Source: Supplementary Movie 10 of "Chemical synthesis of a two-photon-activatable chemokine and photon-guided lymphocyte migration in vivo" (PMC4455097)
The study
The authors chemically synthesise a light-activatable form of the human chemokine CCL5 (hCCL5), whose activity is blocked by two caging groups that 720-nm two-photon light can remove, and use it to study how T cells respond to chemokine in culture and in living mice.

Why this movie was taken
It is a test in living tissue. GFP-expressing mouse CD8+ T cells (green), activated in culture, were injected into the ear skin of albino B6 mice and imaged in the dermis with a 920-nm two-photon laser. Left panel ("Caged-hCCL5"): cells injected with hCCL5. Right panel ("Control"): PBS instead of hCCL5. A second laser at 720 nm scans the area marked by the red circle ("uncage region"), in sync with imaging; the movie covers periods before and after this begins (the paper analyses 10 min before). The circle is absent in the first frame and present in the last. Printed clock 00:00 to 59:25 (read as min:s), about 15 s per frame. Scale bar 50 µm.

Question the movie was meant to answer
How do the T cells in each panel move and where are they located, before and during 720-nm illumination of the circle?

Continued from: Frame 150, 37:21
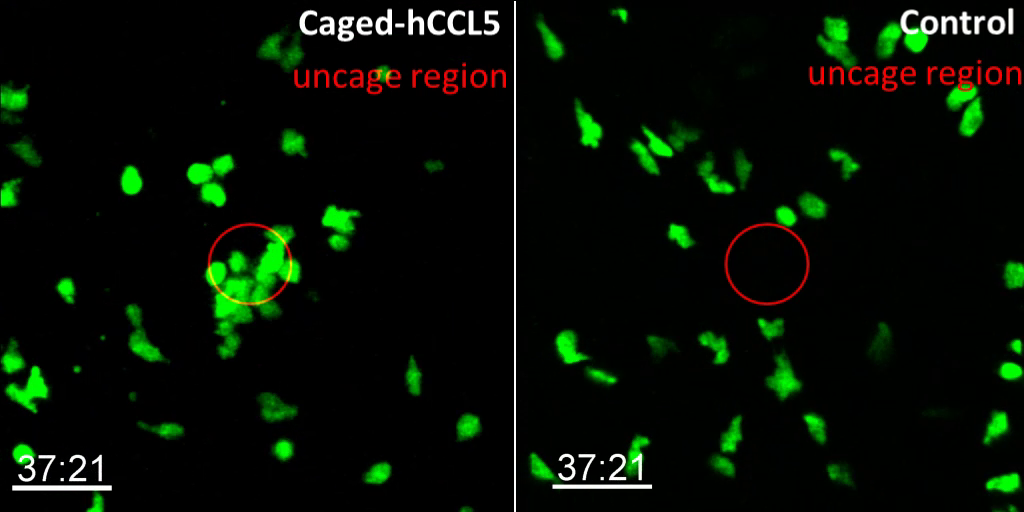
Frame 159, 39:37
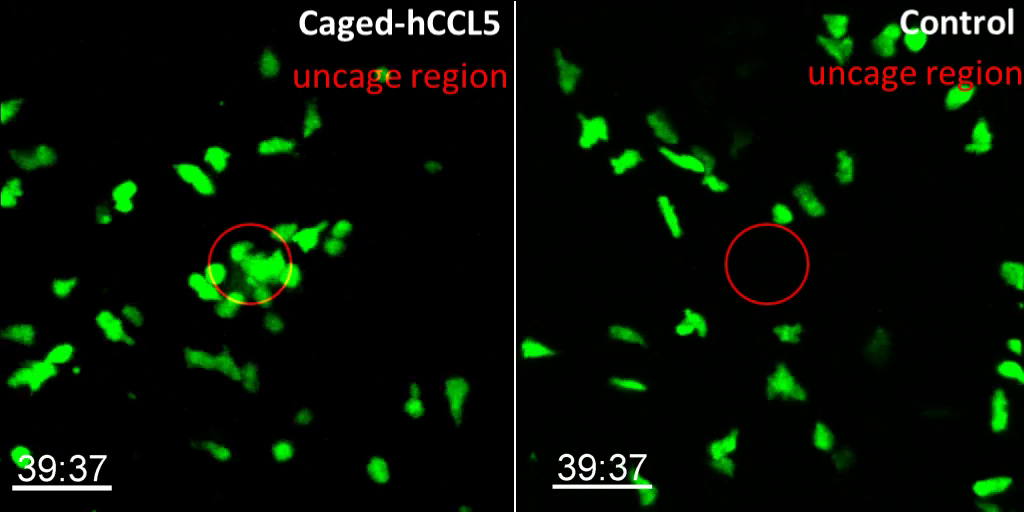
The uncaging patch loses cells from its lower border while gaining a recruit on the flank opposite its early entry side, so the crowd redistributes more than it grows. I read the dim cells trailing below as slowly entering, but one instead detaches, drops about 13 µm and stretches sideways. A bright cell beside them slides about 15 µm along and beyond the rim, and the core inside looks more compact. Release could follow receptor desensitisation or local CCL5 uptake flattening the gradient.

Recruitment continues: a bright cell on the newer entry flank leaves two rounded neighbours and advances about 18 µm to the rim, its tapered rear outward. Another descends roughly 30 µm toward the patch from a distant group, unusually fast at about 14 µm/min. From below, a dim cell approaches about 18 µm, then stalls where it meets the departing one. Farther out, two neighbours crawl in opposite directions, so steering remains uneven.

Control cells crawl up to about 17 µm and elongate, yet their region stays empty, and the pair near its rim does not enter.

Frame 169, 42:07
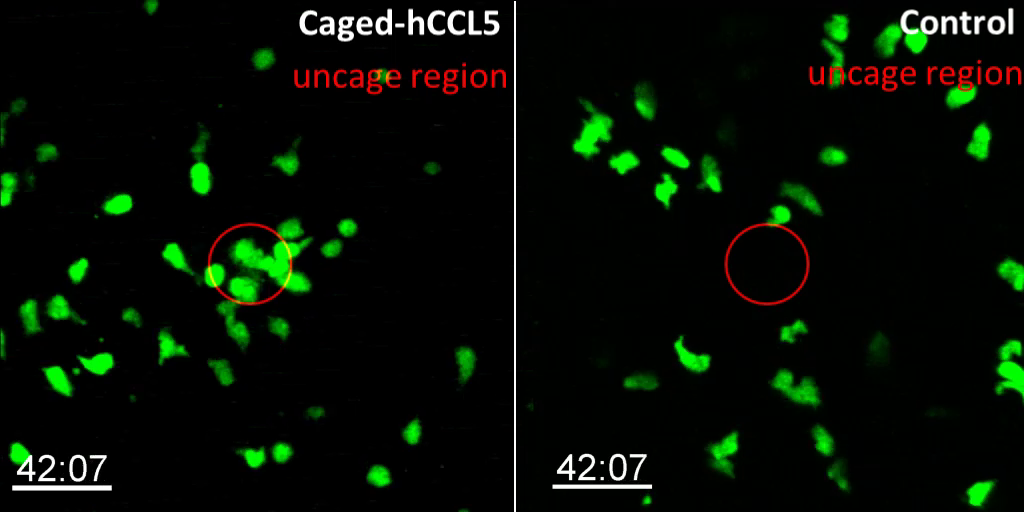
The uncaging patch is exchanging T cells more than gaining them. The bright recruit on the newer entry flank works about 15 µm inward and crosses the rim with its thin rear still outside, while its two round companions stay put. In the lower interior, a cell brightens in place and becomes distinct by 42:07, more likely rising into focus than crawling in across the plane.

Exits match these gains. A bright cell on the early entry flank, pressed against a rounded neighbour, stretches and leaves, moving about 20 µm outward with its narrow tail still toward the patch. Its neighbour stays on the rim, so cells in nearly the same place respond differently, favouring receptor or adhesion state over gradient shape alone. Below, a dim cell slips off the rim. Farther out, another crawls about 27 µm away, near 11 µm/min, so some fast crawling ignores the source.

The cell descending from the distant group slows but keeps its heading, gaining about 24 µm and ending some 35 µm outside the rim. Above the patch a smeared bright body lies along an oblique line at 40:37 and is gone 30 seconds later, far too brief for crawling.

Control T cells reshape and crawl up to about 15 µm, but their region stays empty and the cell beside its rim does not enter.

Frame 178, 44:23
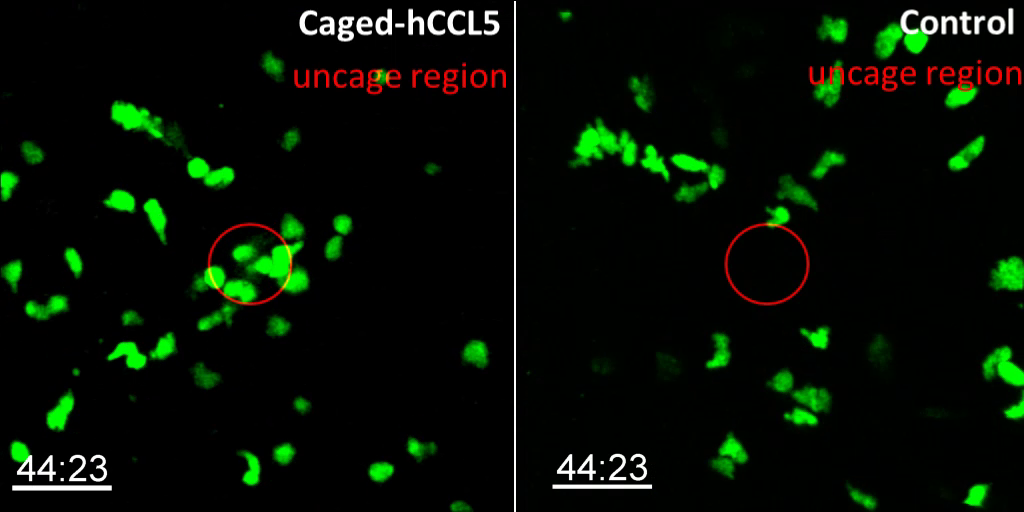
The T cells hold a stable cluster at the uncaging patch, but I see no clear new entry, and steering of cells outside looks weak. The bright cell that had left the rim keeps retreating, another 20 µm or so at about 9 µm/min, its tail still toward the patch. This is sustained exit rather than brief turning, consistent with desensitisation or a weak gradient. The rounded neighbour stays on the rim, and a dim cell appears beside it, probably from another depth.

One bright cell farther below crawls about 18 µm inward, tail outward, then bends against a neighbour. Above, a cell rises into focus and joins two others. By 44:07 the outermost of these three has gone, and a bright body lies some 35 µm away, joined to the remaining pair by a faint strand. Reached in 30 seconds, that would mean about 70 µm/min, far beyond crawling here. It lies along nearly the same line as the streak at 40:37, so a cell is probably being swept along a low-resistance channel such as a vessel, although a second cell entering focus is possible.

Control cells line up end to end and crawl up to about 15 µm, but their region stays empty, so cell contacts form without CCL5.

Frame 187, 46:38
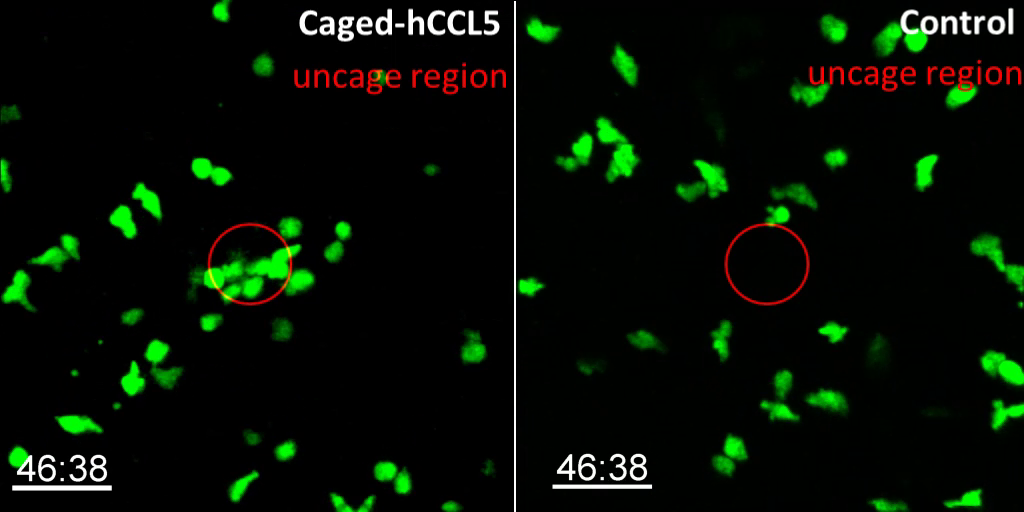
The uncaging patch still holds its T-cell cluster, but the cells now rearrange inside it with no clear new entry, as if most have stopped searching. In the lower interior one bright shape resolves into two rounded cells, while a cell higher up dims and the crowd settles into the lower half. The dim cell just below retracts a thin process that had reached toward the rim and rounds up.

Outside, steering remains mixed. One far cell crawls about 18 µm inward at roughly 8 µm/min, tail outward, until it meets a neighbour. Beside it, another retreats about 15 µm with its tail toward the patch, so distance alone does not set the response.

The bright body joined to the pair above vanishes by the next image, 30 seconds later, and its companions stay. Such a brief visit fits a cell carried through the plane, perhaps along a vessel, better than crawling.

Control cells break up their end-to-end line and keep reshaping; the cell at the rim stays outside, and the region remains empty.

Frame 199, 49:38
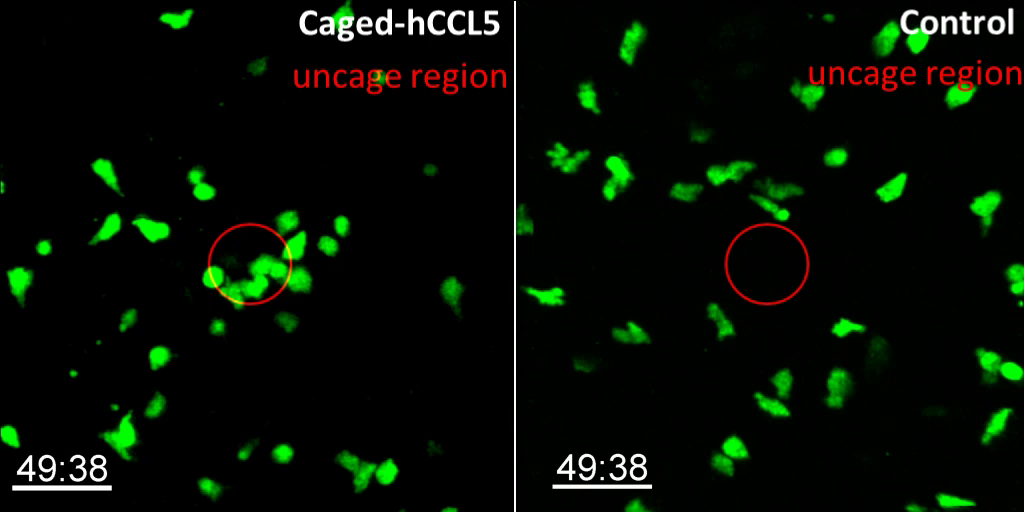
The uncaging patch keeps a T-cell core but is thinning: cells cover about half of it at 46:38 and two-fifths by 49:38. The dim cells of the upper interior and one rim fade, so some have probably left or changed depth, while the rest separate into rounder bodies and one straddles the rim. This loosening fits weak directional guidance inside together with some loss.

Outside, two bright cells on one flank make contact, wrap into an arch by 47:38, then part in opposite directions. One heads for the patch, gaining about 13 µm in the last 90 seconds. The other crawls about 24 µm away at roughly 8 µm/min, its thin rear trailing patchward. Contact may have reset their direction, or their receptor states may differ. A third cell nearby crawls about 20 µm broadly inward, tail outward, near 10 µm/min, although none of these cells enters yet. Lower down, an elongated cell keeps retreating, about 18 µm, and meets another.

Control cells crawl up to about 20 µm. The one beside the rim stretches but stays outside, and its region remains empty.

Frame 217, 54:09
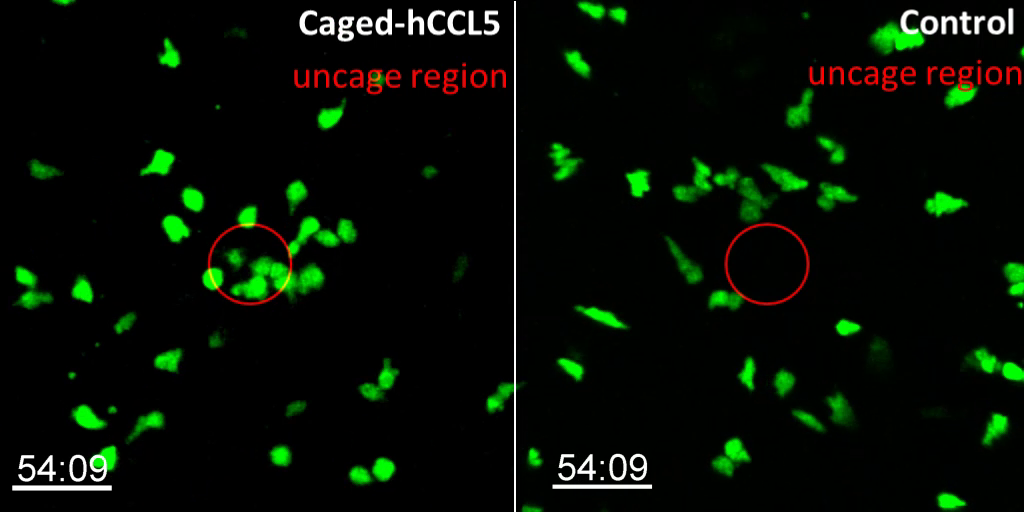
The T cells around the uncaging patch are still exchanging, and the flank that supplied the later recruits is now releasing cells. A bright cell straddling that rim backs out about 12 µm, with a thin rear stretched to the border. Its neighbour retreats about 15 µm, also tail patchward. Desensitisation or local CCL5 uptake could explain both.

Gains roughly offset this. A dim cell below creeps about 15 µm into the cluster's lower edge. At the upper rim another appears in place by 51:09, probably from a different depth, and then holds there. Inside, a dim cell separates from the crowd into the sparse upper half. A distant cell advances about 30 µm patchward in three minutes, tail outward.

The third cell I called broadly inward at 49:38 instead sweeps about 42 µm mostly past the source, while the one heading inward rounds up and stalls about 20 µm outside.

Control cells gather above their region and one crawls about 35 µm toward it, yet none enters; crowding nearby alone is therefore weak evidence for CCL5.

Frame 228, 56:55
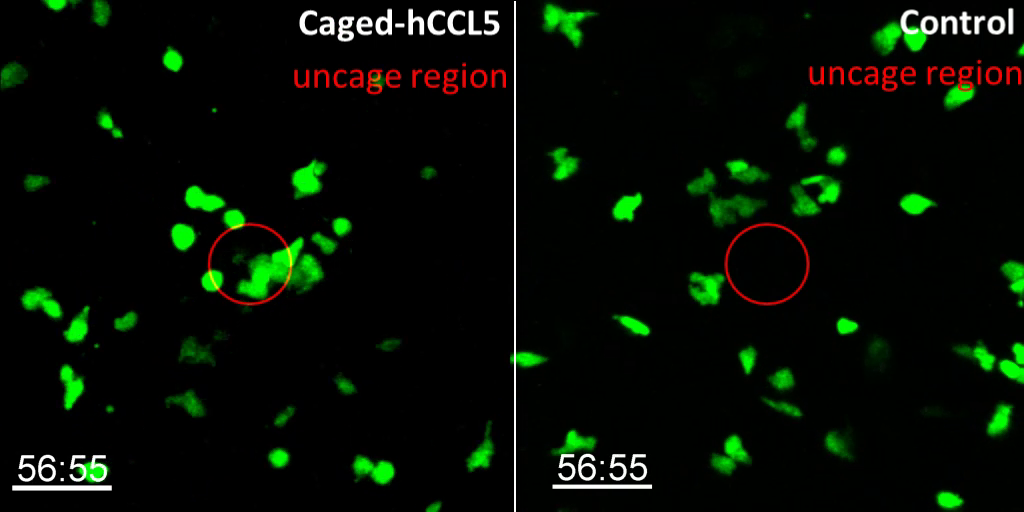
The T cells still treat the uncaging patch as a destination. The flank of the later recruits, which I had said was releasing cells, takes one back: the bright cell that had backed out reverses, slides about 14 µm to the rim and merges with the cluster, its tapered end now outward. That exit was thus a temporary reversal, arguing against lasting desensitisation in this cell. Its outer neighbours linger without entering.

Higher up, a bright cell keeps coming, covering about 34 µm at 12 µm/min with its tail outward until it meets another roughly 30 µm short of the rim. Such persistence suggests guidance, while contact may stall it.

Below, two cells draw 10–17 µm nearer but fade, probably changing depth, and the dim cell in the upper interior also fades. A rounded cell stays fixed at the opposite rim, while another farther out retreats about 18 µm.

One control cell crawls toward its region but joins a neighbour just outside; the interior stays empty.

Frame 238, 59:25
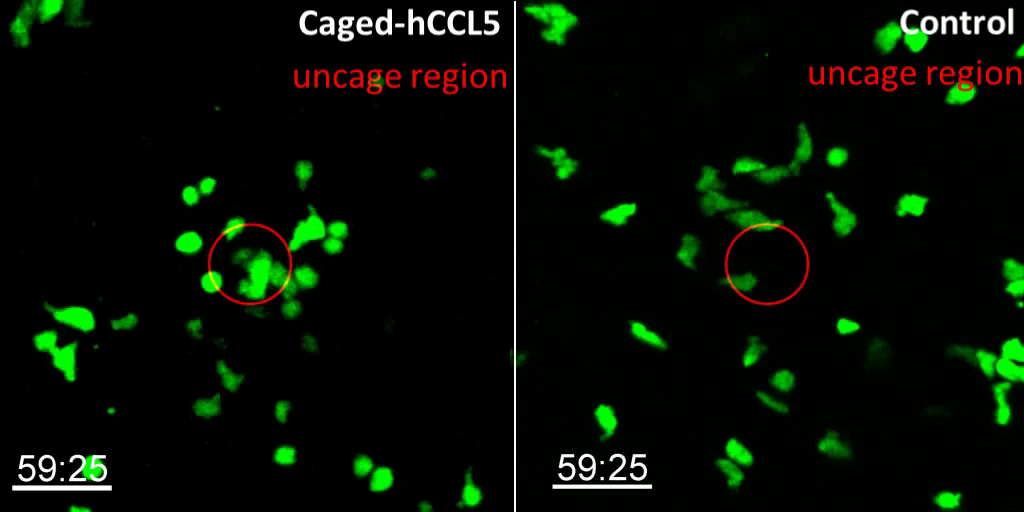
The T cells end the movie still clustered at the uncaging patch, as expected if local CCL5 biases their turning and retention without trapping them. The bright cell descending from above resumes after contact, leaves a dimmer companion behind and covers about 23 µm at roughly 9 µm/min, with a narrow rear outward. It meets the cell that had rejoined the cluster, which now backs out again, so that return was only a temporary commitment. They merge into one bright shape whose tip touches the rim.

Inside, the core stays compact, while cells outside the recruit flank loosen into rounded bodies. A distant cell crawls about 16 µm inward, tail outward; its neighbours meet and rearrange without a shared direction.

The control region is no longer empty. One apparent cell beside it resolves into two, and one enters; another crawls about 25 µm to straddle the upper rim. Intrinsic crawling can thus supply late visitors, making sustained accumulation, rather than entry or speed, the best evidence for a CCL5 response.

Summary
Activated T cells crawl through the dermis on their own actomyosin machinery, and local CCL5 appears to bias where they turn and stay. Before illumination (00:00 to about 10:00), cells in both panels wandered without a shared goal, and some stayed round and arrested. In the caged-chemokine panel, convergence was visible by about 13:30, three and a half minutes after the scan began, with recruits' thin rears pointing away from the patch. Cells covered under a tenth of the patch at 10:31, about a third at 13:30, 40–50% from 18:00 to 29:00 and nearly two-thirds at 37:00–39:00; coverage then fell to about 40% by 50:00 and held there. Early recruits came mainly over one flank and later ones over the opposite flank, so the cluster shifted across the patch. Cells outside drifted inward at about 2.3 µm/min from 10 to 20 min and 1.3 µm/min from 20 to 30 min, then hardly at all, while median crawling speed rose only from 3.7 to 4.4 µm/min, so steering and retention probably matter more than acceleration. Control cells kept crawling under the same light, but covered less than a tenth of their region throughout: a few visitors up to about 19:00, one from about 26:00 to 33:00 and late arrivals by 59:25. Receptor signalling and the gradient itself were not imaged.

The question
Before illumination, T cells in both panels crawled or rested without a shared destination. During it, cells beside caged chemokine converged from several sides and kept a turning-over cluster in and around the circle, clear at 20:48, 32:35, 44:23 and 59:25. Control cells stayed motile but did not accumulate; their circle was empty at 20:48 and 44:23, with one cell across the rim at 32:35 and one inside plus one straddling the rim at 59:25. The movie answers clearly for location. For movement it shows an inward bias in the first 20 minutes of light that was absent before it and absent from controls over the same period. Controls drifted inward at about 1 µm/min in the last ten minutes without accumulating, so weak drift alone proves little. One focal plane, one pair of fields and a caged panel that refreshes only every 30 seconds, against 15 in the control, limit fine timing and cannot establish reproducibility.

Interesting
First, guidance fades and retention is leaky although the light continues. Inward drift was lost after about 30 min, coverage fell after 39:00, and several cells left with their rears toward the patch (20:48, 42:07–44:23); one exited, returned and backed out again (54:09–59:25). Desensitisation, CCL5 uptake or loss of caged stock could explain this. In a transfected cell line, CCL5 drives CCR5 inside at about 9% per minute (PMC4911081), fast enough to matter here. I am confident of the exits, not the cause. Internalisation-defective CCR5 and a receptor-trafficking reporter would test it.

Second, recruits often paused or rounded at the rim before entering (28:50–30:50). Crowding, adhesion or a flattened gradient could stop them. Confidence is moderate, because depth is unresolved. Volumetric imaging at lower cell density, with and without integrin blockade, would help separate these.

Third, cells beside caged chemokine were rounder than controls from 00:00, before uncaging (median length-to-width ratio about 1.4 against 1.7), and stayed so. Residual CCL5 activity, injection-site differences or cell health are possible. Confidence in a treatment effect is low from one pair. Replicate injections, including permanently inactive CCL5 and CCR5-deficient cells, with blinded shape scoring, would test it.

